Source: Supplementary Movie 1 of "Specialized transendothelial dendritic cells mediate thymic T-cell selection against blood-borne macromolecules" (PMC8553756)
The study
The authors transplant embryonic mouse thymus under the kidney capsule of recipient mice and, weeks later, image the graft in living, anaesthetised animals by multiphoton intravital microscopy, to study thymic dendritic cells (DCs) and the interface between thymus and blood.

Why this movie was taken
It is part of the basic description of DC behaviour in the graft. The recipient was irradiated and given a 1:1 mix of CD11c-YFP and wild-type bone marrow, so only a fraction of its own (endogenous) DCs are labelled (green). Splenic DCs labelled with the dye CMAC (blue) were injected into the blood and imaging was done 2 h later; blue cells in the thymus are called homed DCs. Red is TRITC-dextran injected into the blood, marking vessel lumens. Single panel; z-stacks covering 42 µm were taken every 20 s. The printed clock runs from 0 to 50 min 20 s. Scale bar 50 µm.

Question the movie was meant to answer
How do the endogenous and the homed DCs behave in the thymus 2 h after transfer, and does their motility differ?

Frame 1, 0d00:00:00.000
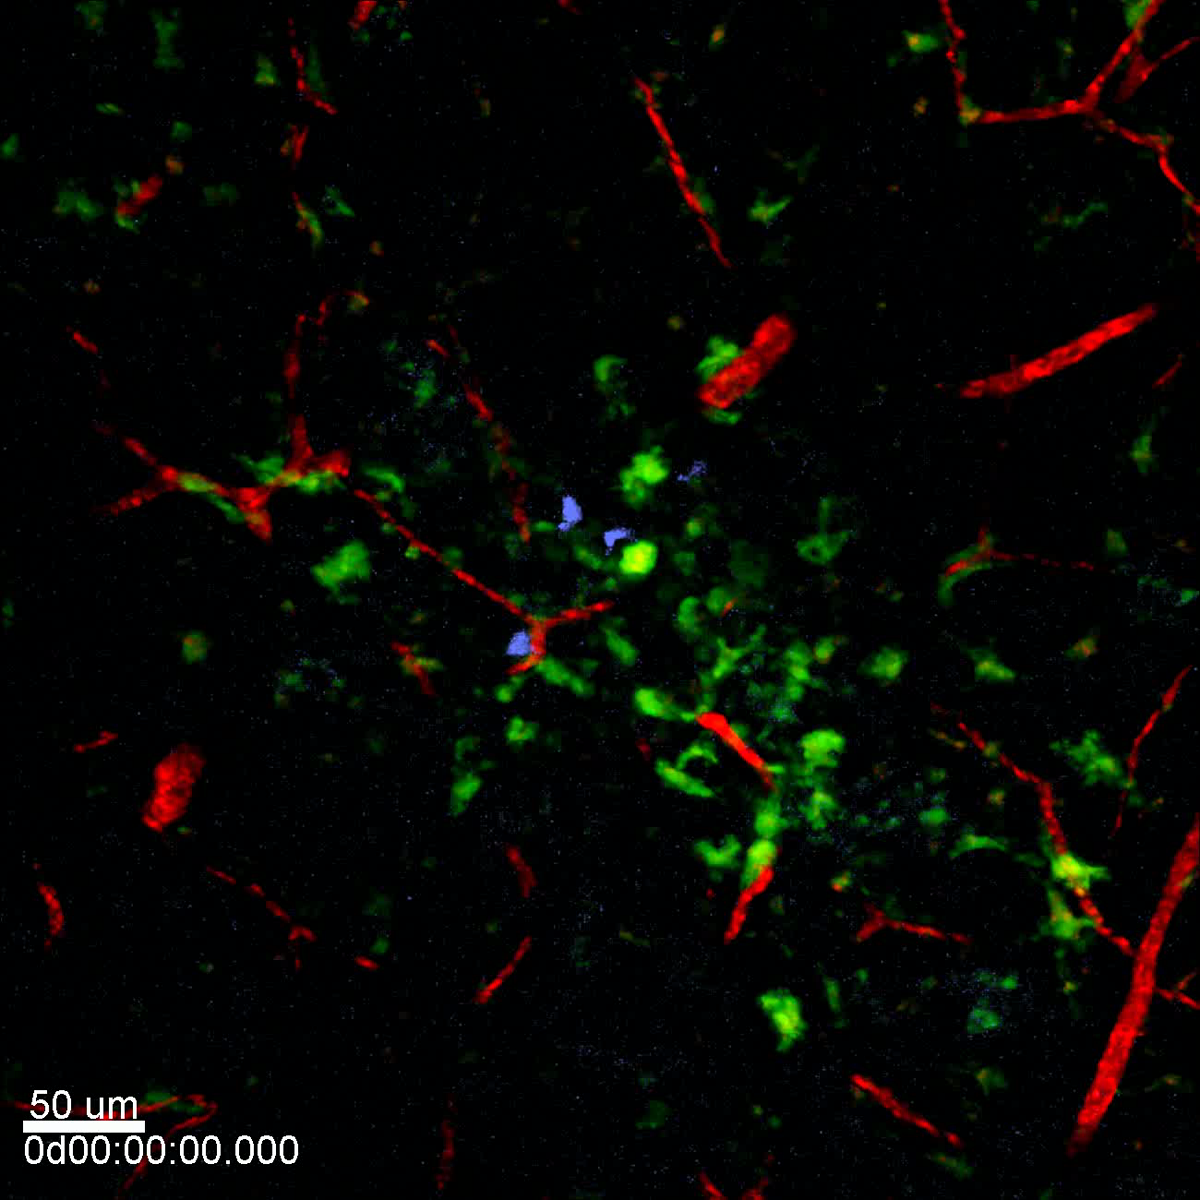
The thymus graft is filming as a living, perfused organ, in which DCs display self antigens to developing T cells so that strongly self-reactive ones can be deleted or diverted to the regulatory lineage. From other work, the DC1 subset develops inside the thymus from immigrant precursors, while some other DCs arrive from blood already differentiated, in a proportion still debated [PMC12626115], and can bring peripheral antigens with them. This experiment puts endogenous and newly arrived cells side by side and asks whether newcomers move differently.

At the start, the host circulation feeds the graft: dextran fills thin branching capillaries and a few wider vessels and stays largely within their lumens. Endogenous CD11c-YFP DCs are scattered widely but crowd into one central zone, probably medulla or the corticomedullary border, although no marker here confirms that. Many are irregular or branched, a few rounded, and several lie along vessels. Because of the mixed marrow, unlabelled DCs must fill some of the dark space.

Only about four CMAC-labelled homed DCs are visible, one of them faint. One abuts a capillary fork; the others lie off the visible lumens, two of them near a bright rounded YFP cell, suggesting that some have already left the blood. Depth overlap could mimic contacts, and motility cannot yet be judged.

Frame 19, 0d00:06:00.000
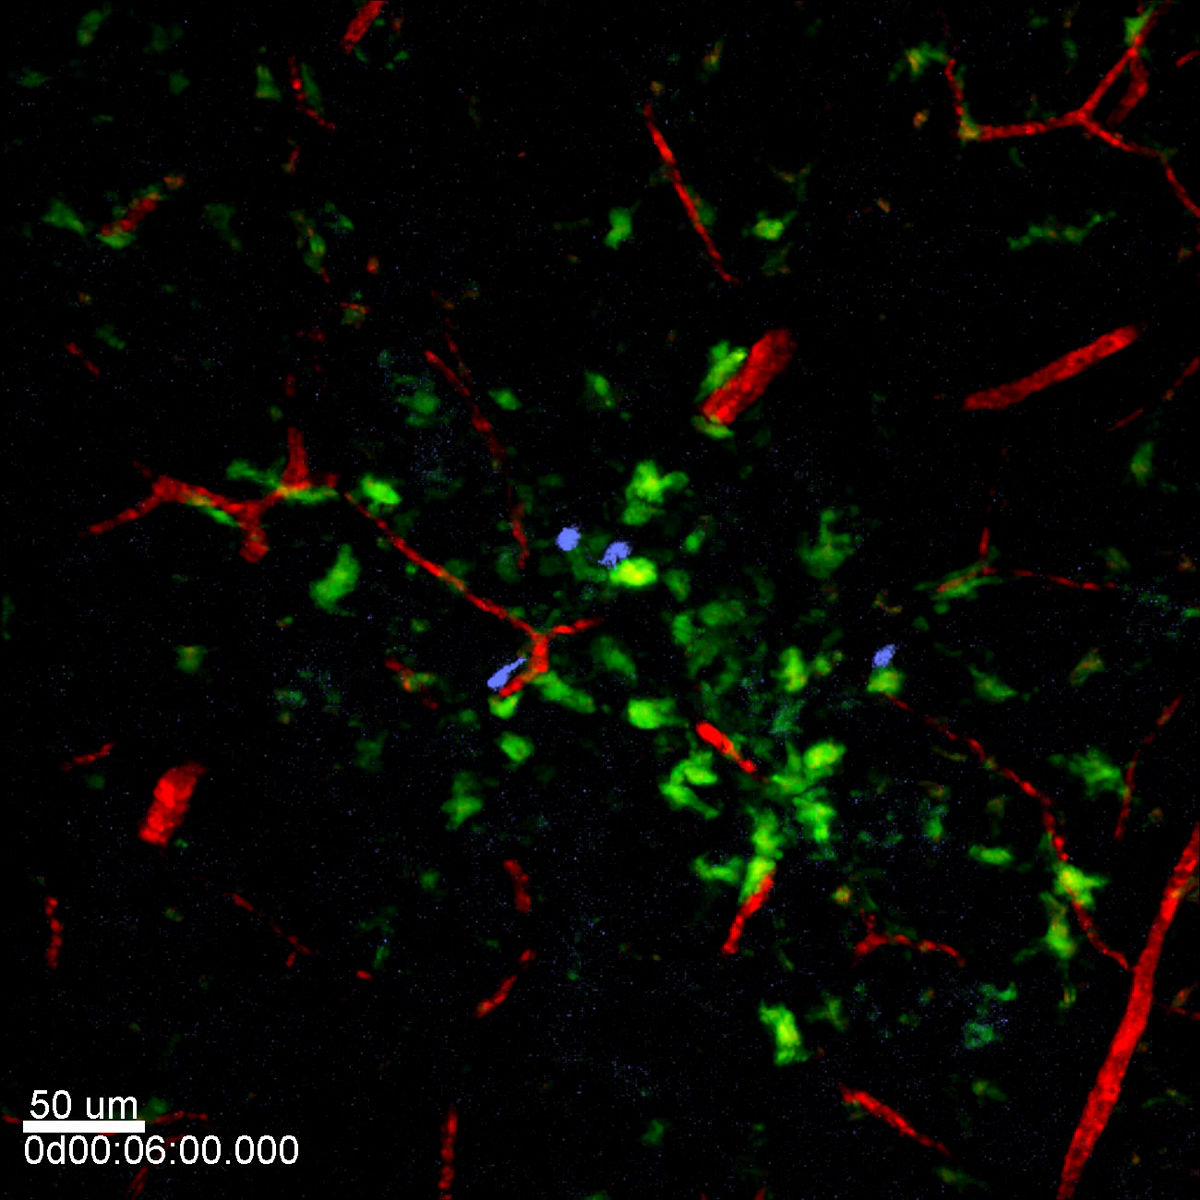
Homed DCs are alive and motile, but over these six minutes they mostly probe locally rather than travel. The one at the capillary fork shuttles across the branch within a few minutes, then returns and stretches alongside it, moving roughly 10 µm in its fastest minute but ending close to where it began. Holding position beside a perfused vessel suggests adhesion or perivascular crawling, though luminal crawling remains possible. The pair near the bright YFP cell repeatedly change shape with little net displacement once tissue drift is discounted; sustained proximity makes contact plausible, not proven.

A further homed DC becomes visible after about 4 min beside a YFP cell near a thin capillary, while the faint one fades away. Either may simply have crossed the imaged depth, so entry from blood is not shown.

Most endogenous DCs also stay put while reshaping; the bright one flattens from its rounded form. Both populations therefore look largely confined so far, with the fork cell the most active of the homed DCs.

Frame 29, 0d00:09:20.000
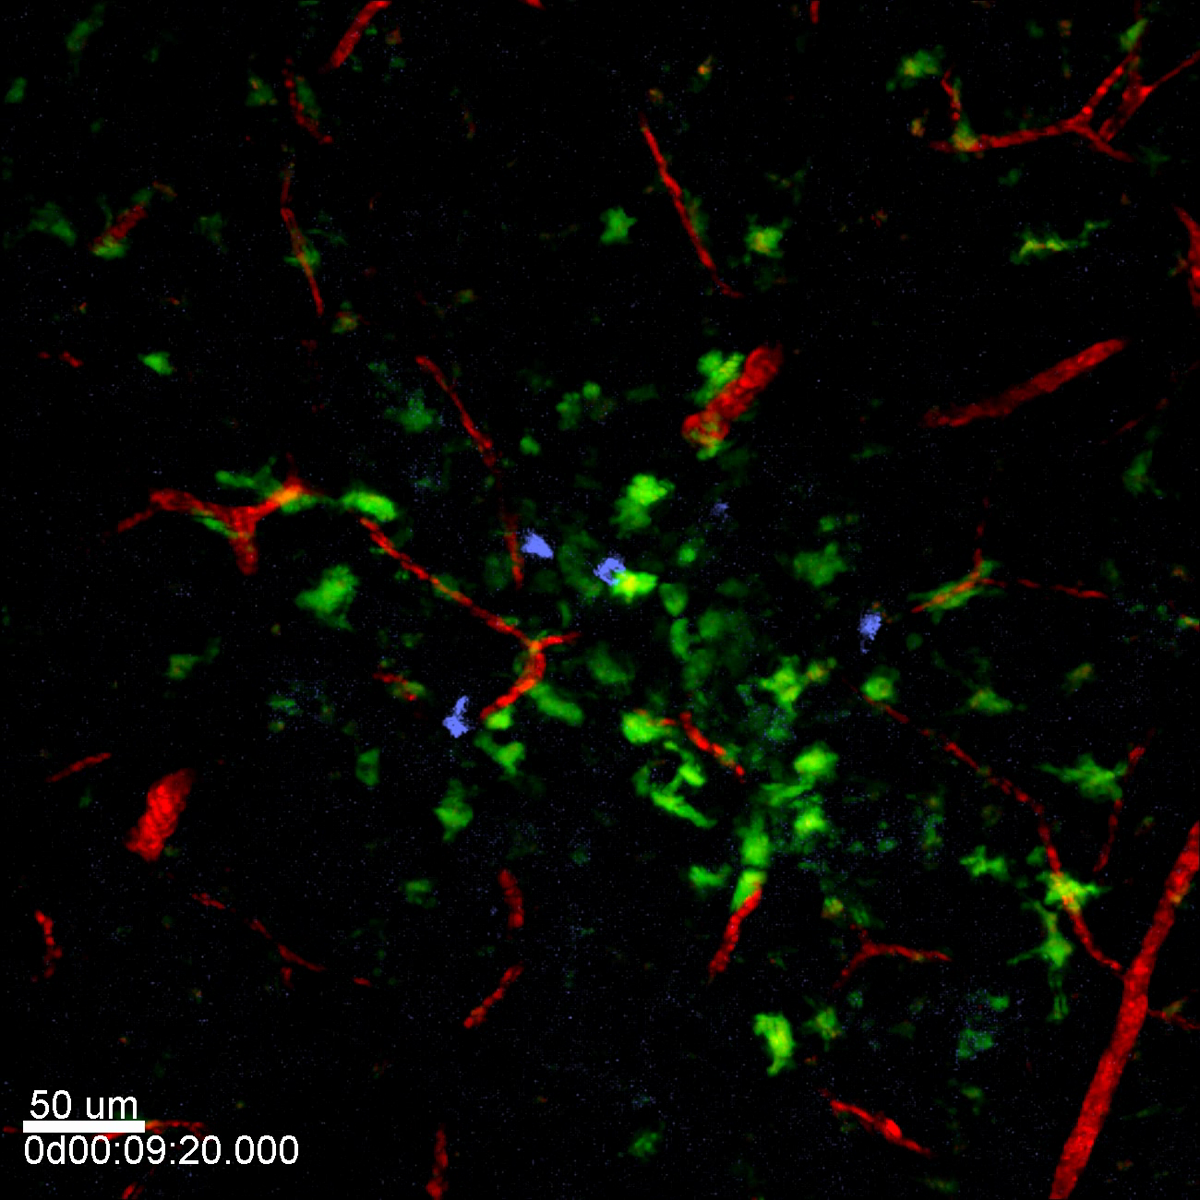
Homed DCs now switch from local probing to short migration, though not all at once. The fork cell first holds its stretched pose beside the capillary, then from about 7.5 min withdraws and moves beyond the branch tip, about 20 µm in all after allowing for tissue drift. It ends clear of the visible lumen, which favours an extravascular cell over luminal crawling. The DC near the thin capillary elongates after about 8 min and pulls some 15 µm away from its YFP neighbour, so that association was transient.

The pair also diverges: one moves roughly 10 µm toward a nearby capillary, while its partner stays against the bright YFP cell, probably through adhesion. Such stop-and-go behaviour would let a DC alternate between holding and sampling. A faint homed DC becomes visible from about 7 min, possibly just a depth change.

Most endogenous DCs extend and retract processes in place, but one compact YFP cell, which comes into view away from the central cluster after 6 min, travels about 15 µm by 9.3 min. The earlier impression that both populations are similarly confined no longer fits, although one motile YFP cell and so few homed cells cannot settle the comparison.

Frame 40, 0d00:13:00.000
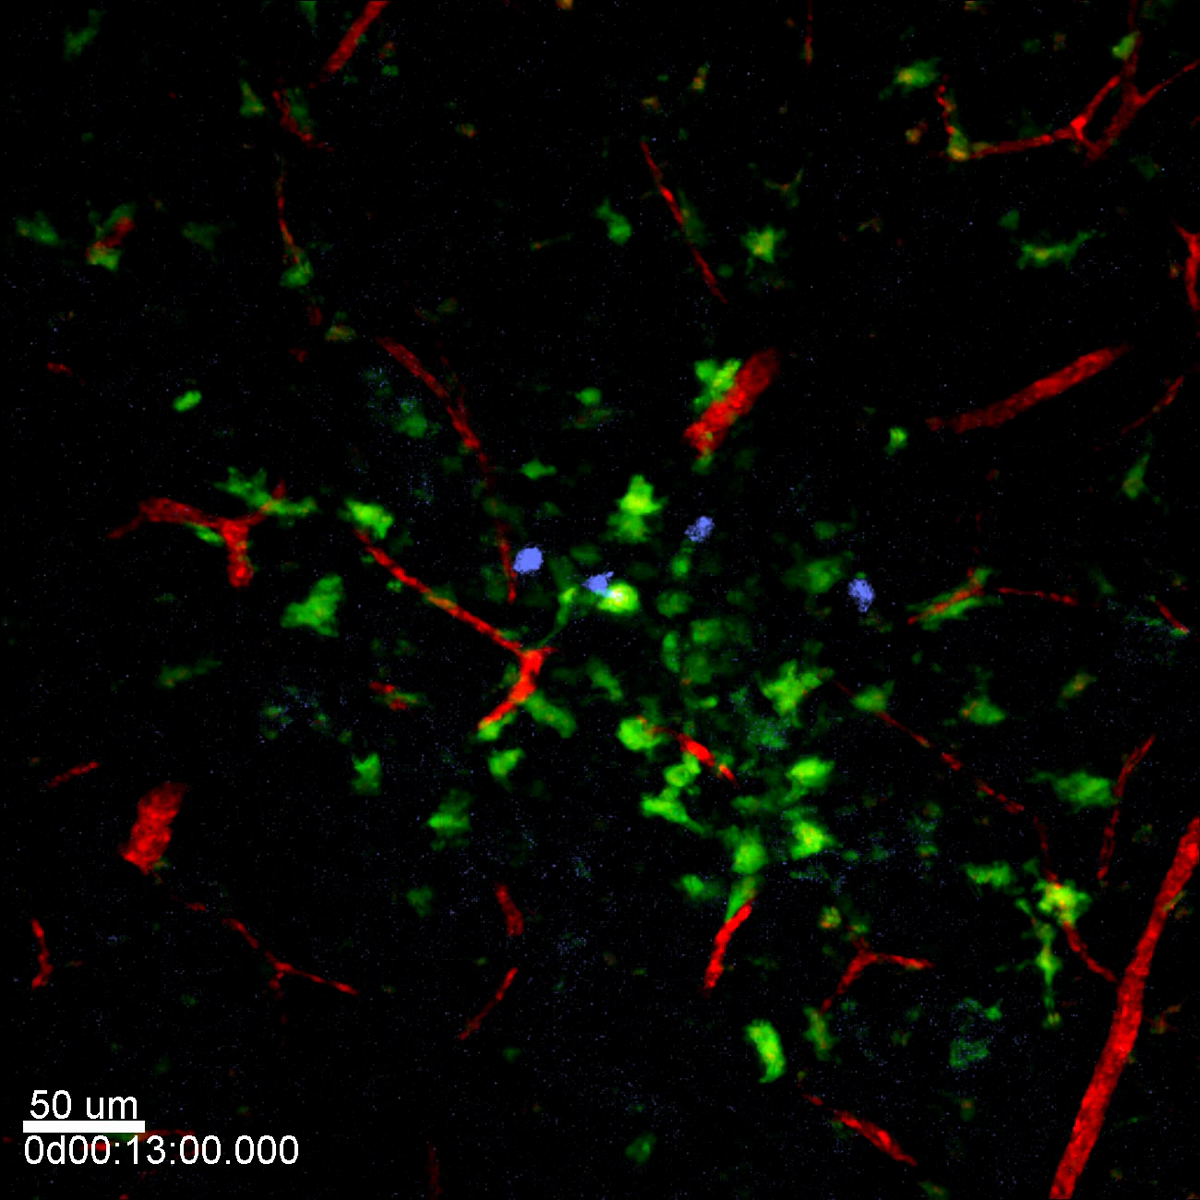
Homed DCs now show a spread of behaviours rather than one shared pattern. The DC near the thin capillary keeps migrating, about 15 µm farther from its former YFP neighbour after allowing for drift, or roughly 4–5 µm/min. The former fork cell dims and shrinks from about 10 min and is gone by about 11.5 min, while neighbouring YFP cells and the capillary remain visible. It therefore probably crawled out of the imaged depth rather than died.

The DC that moved toward the nearby capillary now pauses and rounds up beside it. Its former partner still hugs the bright YFP cell while changing shape, strengthening the case for lasting adhesion. The faint homed DC brightens as it probably moves into the imaged volume.

Endogenous DCs are not uniformly stationary: the compact YFP cell away from the central cluster keeps going, another 15–20 µm, mostly in the first two minutes. Others remain anchored and reshape, so motility overlaps between populations.

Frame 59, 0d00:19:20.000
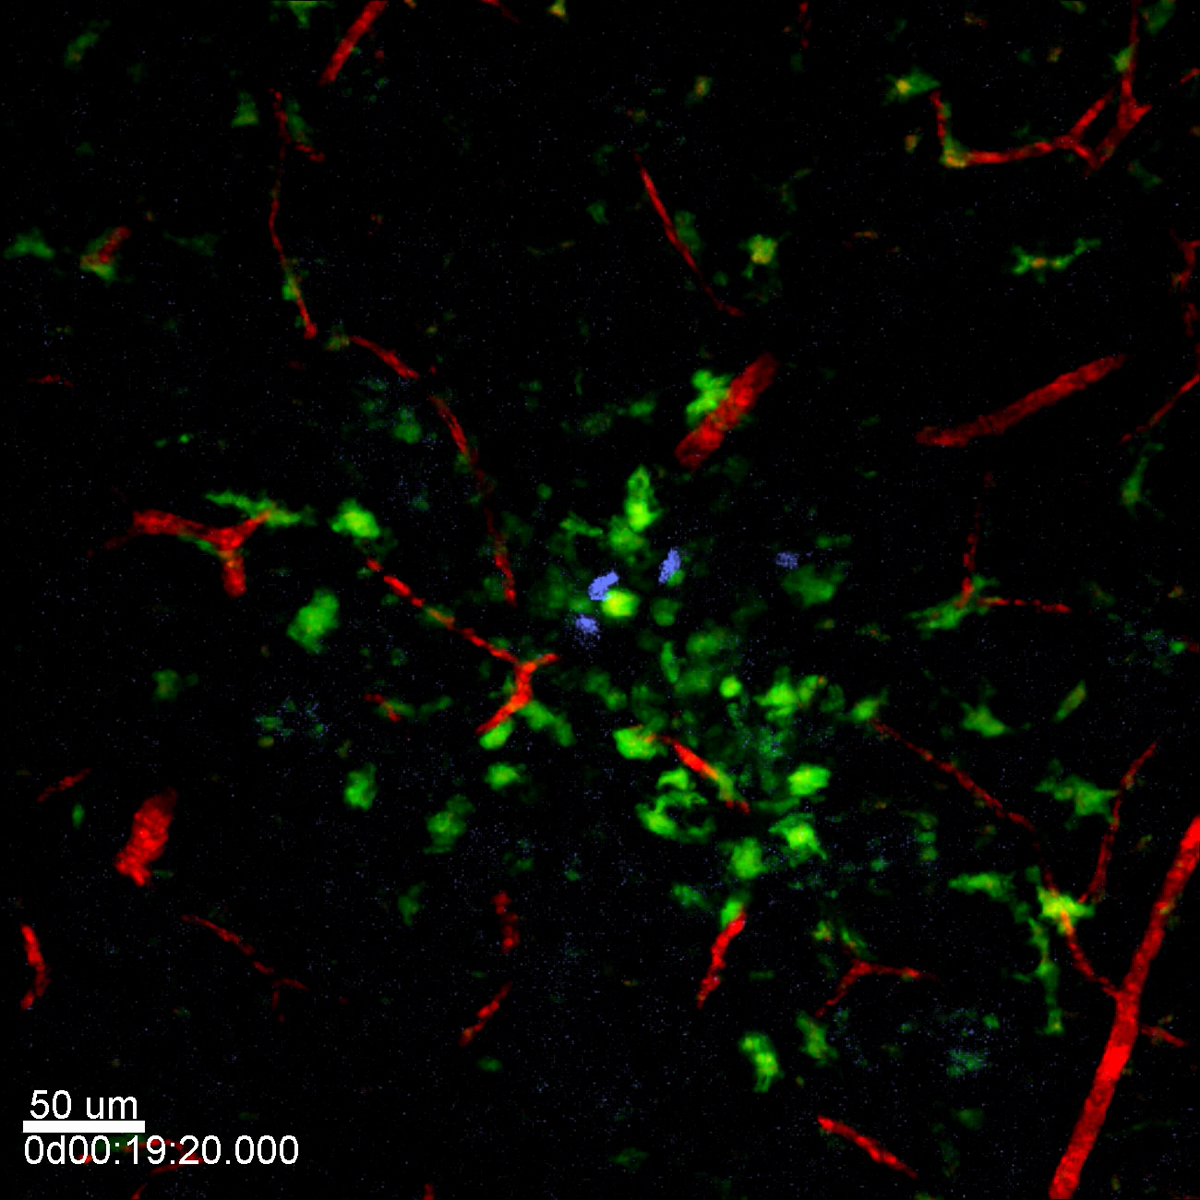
Homed DCs are now migrating toward one another, and three of the four end nearer the bright YFP cell. The DC that had paused beside the capillary turns back within the first minutes, covers about 15 µm by 16 min and rejoins its former partner against that cell. The two outlines overlap near 18 min and separate again by 19 min, one on a new side of the bright cell, so which is which is uncertain. The capillary stop was thus a pause, not an arrest.

The DC that left its YFP neighbour by the thin capillary travels another 30 µm or so, about 5 µm/min, with fairly consistent direction, then dims, probably leaving the imaged depth. The formerly faint DC lingers until about 16 min, then elongates and moves roughly 15 µm. A shared chemokine cue or adhesive niche could explain this convergence, but so few cells could meet by chance.

In one 20 s stack at 15.3 min several extra YFP cells and a further homed DC appear together and are gone in the next. This is a brief depth displacement, and it shows that homed DCs also lie just outside the imaged volume and are being undercounted.

Most endogenous DCs reshape in place, including the bright one, while the compact YFP cell creeps on and then fades from view. Homed DCs still look the more motile group.

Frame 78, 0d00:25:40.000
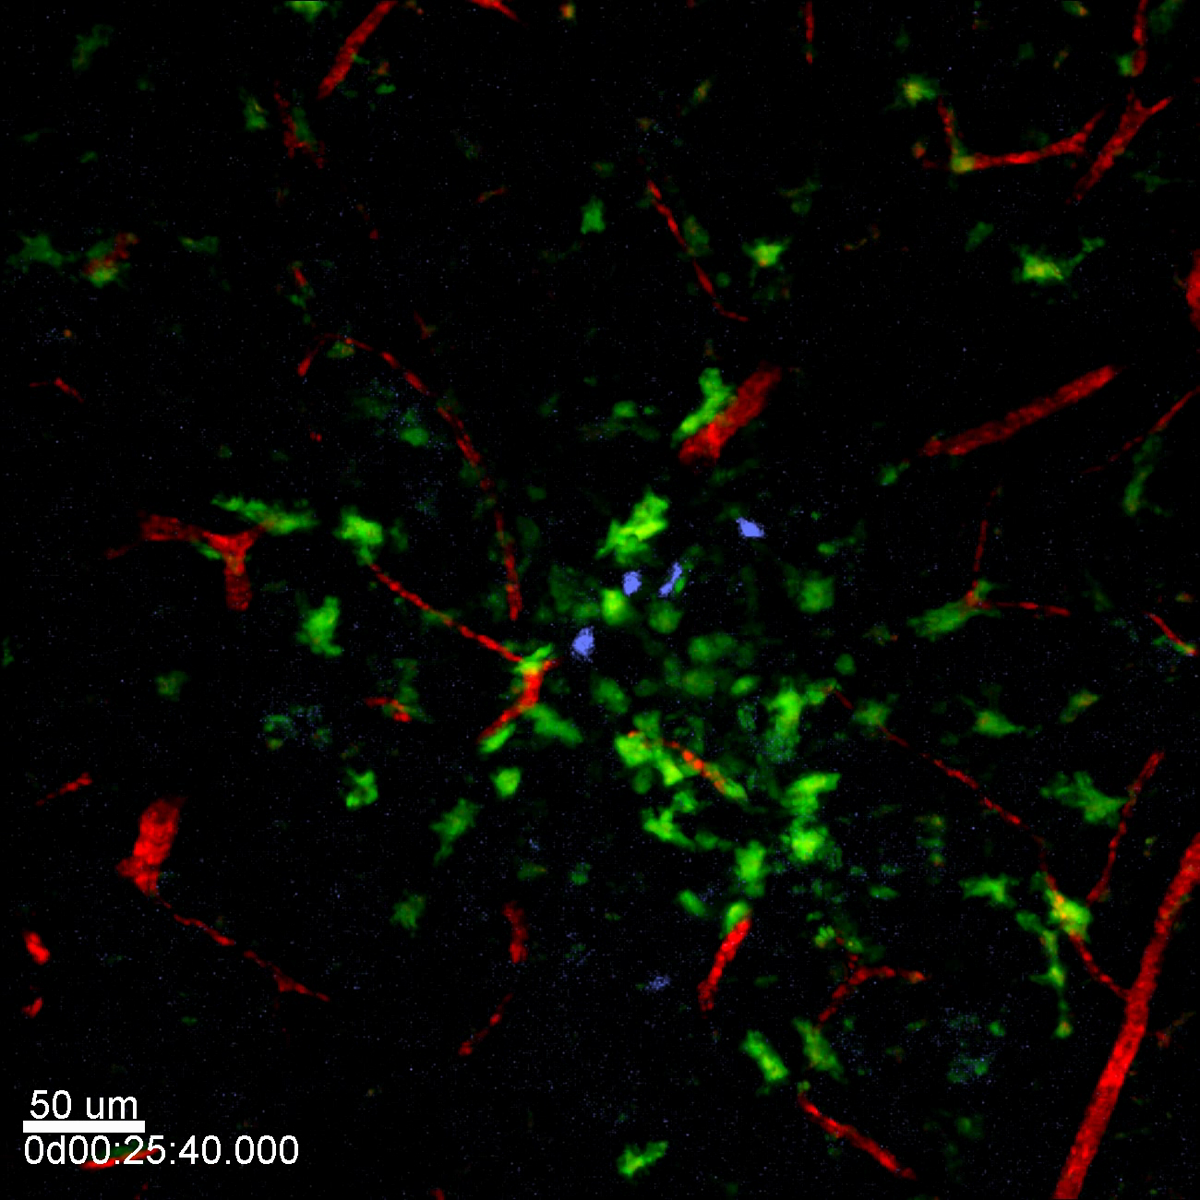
Homed DCs continue to patrol, visiting and leaving the bright YFP cell instead of gathering stably around it, so the earlier convergence was temporary. One leaves its side, travels about 15–20 µm until roughly 22.5 min, then turns toward the capillary fork, sending out processes on the way. Another closes in by roughly 10 µm over the first two to three minutes, lingers, then elongates and withdraws. A third shifts about 10 µm around the bright cell while staying close. These reversals argue against a strong, steady chemokine pull and fit brief adhesive sampling.

The DC from the thin capillary stays in view, brightens and moves another 20 µm, about 3–4 µm/min, so its earlier dimming was not an exit from the imaged depth. A faint CMAC signal far from this group is probably a depth change.

An endogenous DC takes up a place on the capillary fork. A slender YFP body comes into view just beyond the bare fork at about 20.3 min, lengthens until it touches the vessel, then draws in and caps the fork by 25.7 min. It could be a whole cell or one process of a cell lying deeper. Another YFP cell stretches along a wide vessel, and most remodel without travelling far.

